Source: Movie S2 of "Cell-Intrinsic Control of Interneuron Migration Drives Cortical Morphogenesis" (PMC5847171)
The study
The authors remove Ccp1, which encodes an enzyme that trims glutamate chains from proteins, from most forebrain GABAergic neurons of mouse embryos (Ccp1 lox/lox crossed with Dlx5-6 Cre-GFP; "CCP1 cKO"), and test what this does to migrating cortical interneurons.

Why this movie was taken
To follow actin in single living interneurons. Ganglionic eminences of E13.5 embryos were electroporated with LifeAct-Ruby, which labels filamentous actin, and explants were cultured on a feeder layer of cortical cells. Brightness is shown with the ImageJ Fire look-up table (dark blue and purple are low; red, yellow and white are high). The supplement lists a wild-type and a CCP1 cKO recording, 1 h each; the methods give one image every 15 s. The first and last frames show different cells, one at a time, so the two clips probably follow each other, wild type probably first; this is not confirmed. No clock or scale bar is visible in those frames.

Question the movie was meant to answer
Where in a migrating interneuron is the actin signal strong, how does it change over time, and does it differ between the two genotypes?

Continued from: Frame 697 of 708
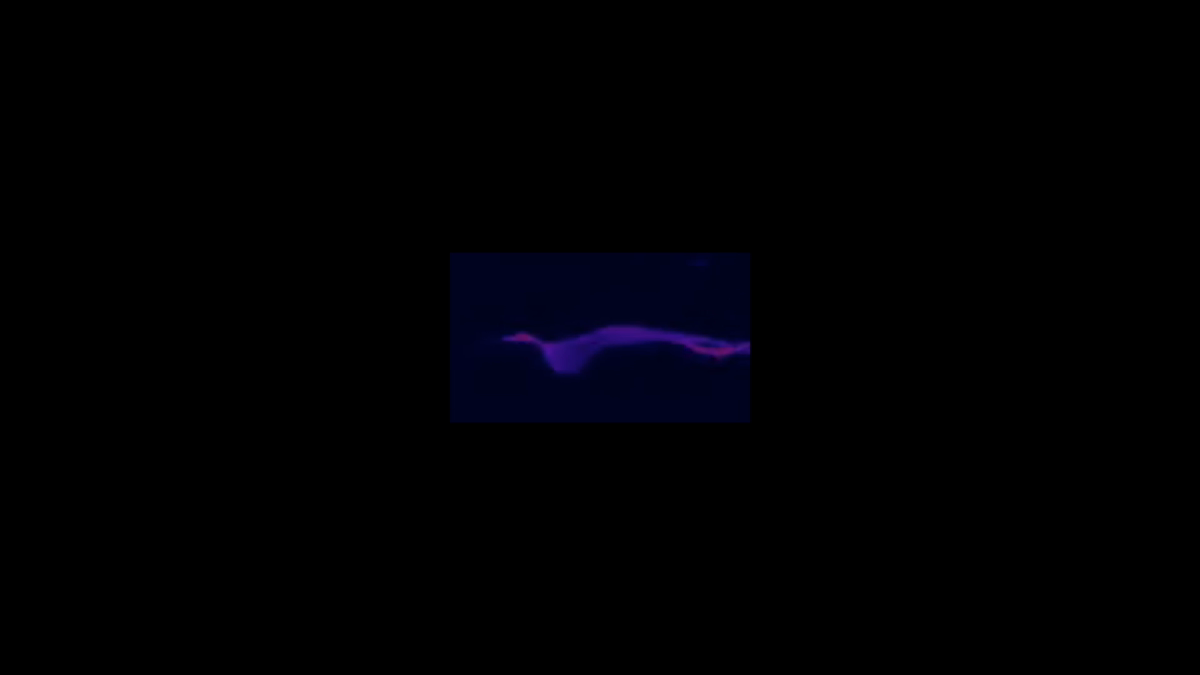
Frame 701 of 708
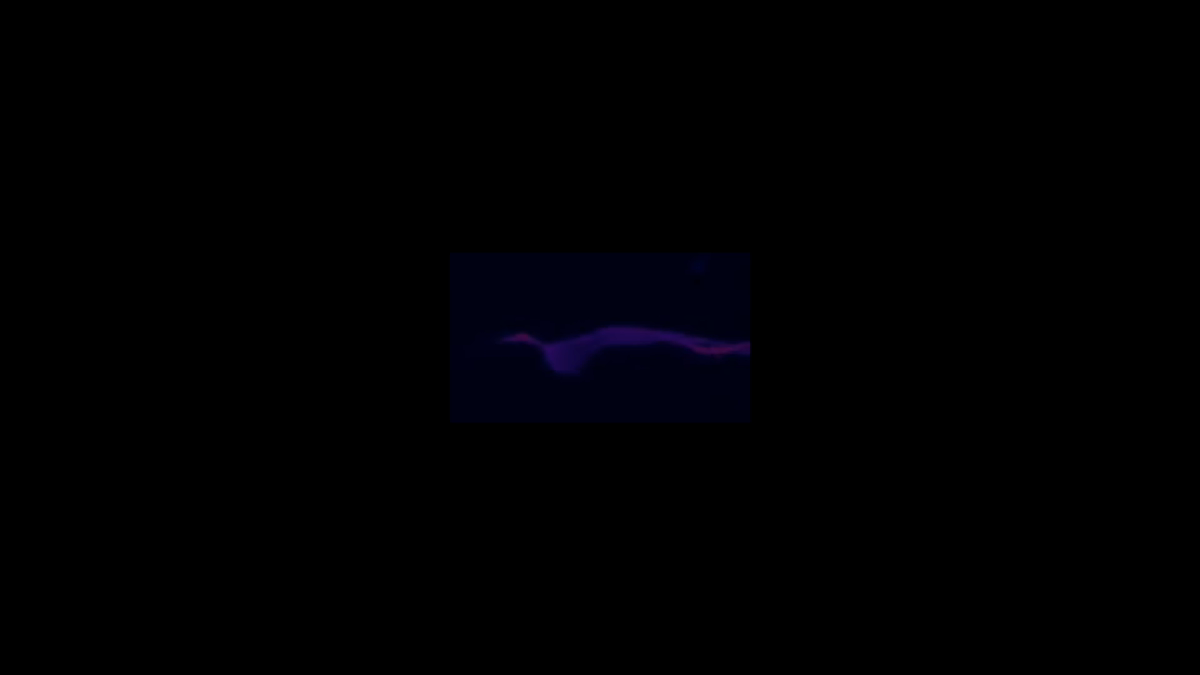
The CCP1 cKO cell stays at rest as its clip fades out. The off-axis soma lobe, trailing process and thick near part of the leading process keep their positions, so the nucleus, still unlabelled, shows no sign of a late jump. LifeAct-Ruby falls in cell and background together, so the loss is not evidence of actin disassembly. F-actin still ranks highest in the trailing process and the arm ahead, with the soma dimmer.

The gap between that arm and the main process becomes hard to see, and the arm looks flatter. This happens abruptly as fine detail softens across the whole cell, so it probably reflects the fading image and not the arm rejoining the process; branch versus splitting process stays unresolved. The clip therefore ends after one slow translocation without a burst, but one cell per genotype cannot tie that to CCP1 loss.

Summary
A migrating interneuron extends a leading process, then moves its nucleus into it. Earlier work assigns the forces to microtubule pulling at the front and actomyosin pushing at the rear (PMC7642122). LifeAct-Ruby shows only the actin side. Title cards name the first cell wild type and the second CCP1 cKO. Times are frame numbers: the clips hold about 43 and 66 separate images, some 11 and 16 min at the stated 15 s each and not 1 h, so minutes remain uncertain.

The wild-type cell starts with a rear-biased cortical shell (123–135). F-actin then moves briefly to the front pole as the swelling leaves, and the shell evens out (by 209). A cone opens into the process, F-actin strengthens at the rear, and the soma accelerates (247). The whole soma travels fastest at 247–273, glides on (291) and brakes (297), covering nearly two soma diameters.

The CCP1 cKO cell begins with F-actin strongest in its processes (427–439). It builds up rear and flank cortex (513), creeps forward (589), glides on while F-actin narrows to a rear focus (633), then stops and loses the focus (693). It advances about one soma width without a burst and ends as an off-axis lobe (701).

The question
The movie answers this partly. In the wild-type cell, F-actin is strongest in the soma cortex, mainly at the rear during translocation (247–291), with a brief front accumulation before it; the leading process brightens before and after the fastest phase (209, 291). In the cKO cell, it shifts from the processes (429) to the rear taper and flanks (513), then a rear focus (633), and back to the processes (693–701).

Both cells therefore enrich rear F-actin while the soma moves. They differ in speed: the fastest steps are about a sixth of a soma diameter per image in the wild-type cell and a tenth of a soma width in the cKO cell, a comparison that assumes equal image intervals. One cell per genotype, fades and possible refocusing prevent a genotype conclusion. Myosin, force and nucleus are unlabelled.

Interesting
1. The wild-type cell opens a cone at the soma front before its rear accelerates (209–247). Front softening or microtubule pulling may license the rear push. Confidence is moderate for the order, low for the cause. Imaging nucleus, centrosome and myosin together, with local photoactivated inhibition of contraction at either end, would test this.

2. F-actin seems to alternate between soma and distal processes in both cells (209–291, 439–513, 633–693) while the total signal changes little, which favours redistribution over net assembly. Filaments or monomers may be shared between exploration and contraction. Some switches take only one to three images, so focus could mimic them. Confidence is moderate for the pattern, low for exchange. Volumetric imaging with a cytoplasmic reference and photoconvertible actin would separate flow, assembly and refocusing.

3. The cKO cell's soma swings off-axis as rear F-actin narrows to a focus, while a thin arm later separates ahead (633–701). Uneven contraction may divert the nucleus, and a stalled soma may favour branching. Confidence is low. Nuclear and membrane labels in many cells of each genotype, plus laser cutting of the rear focus, would test this.

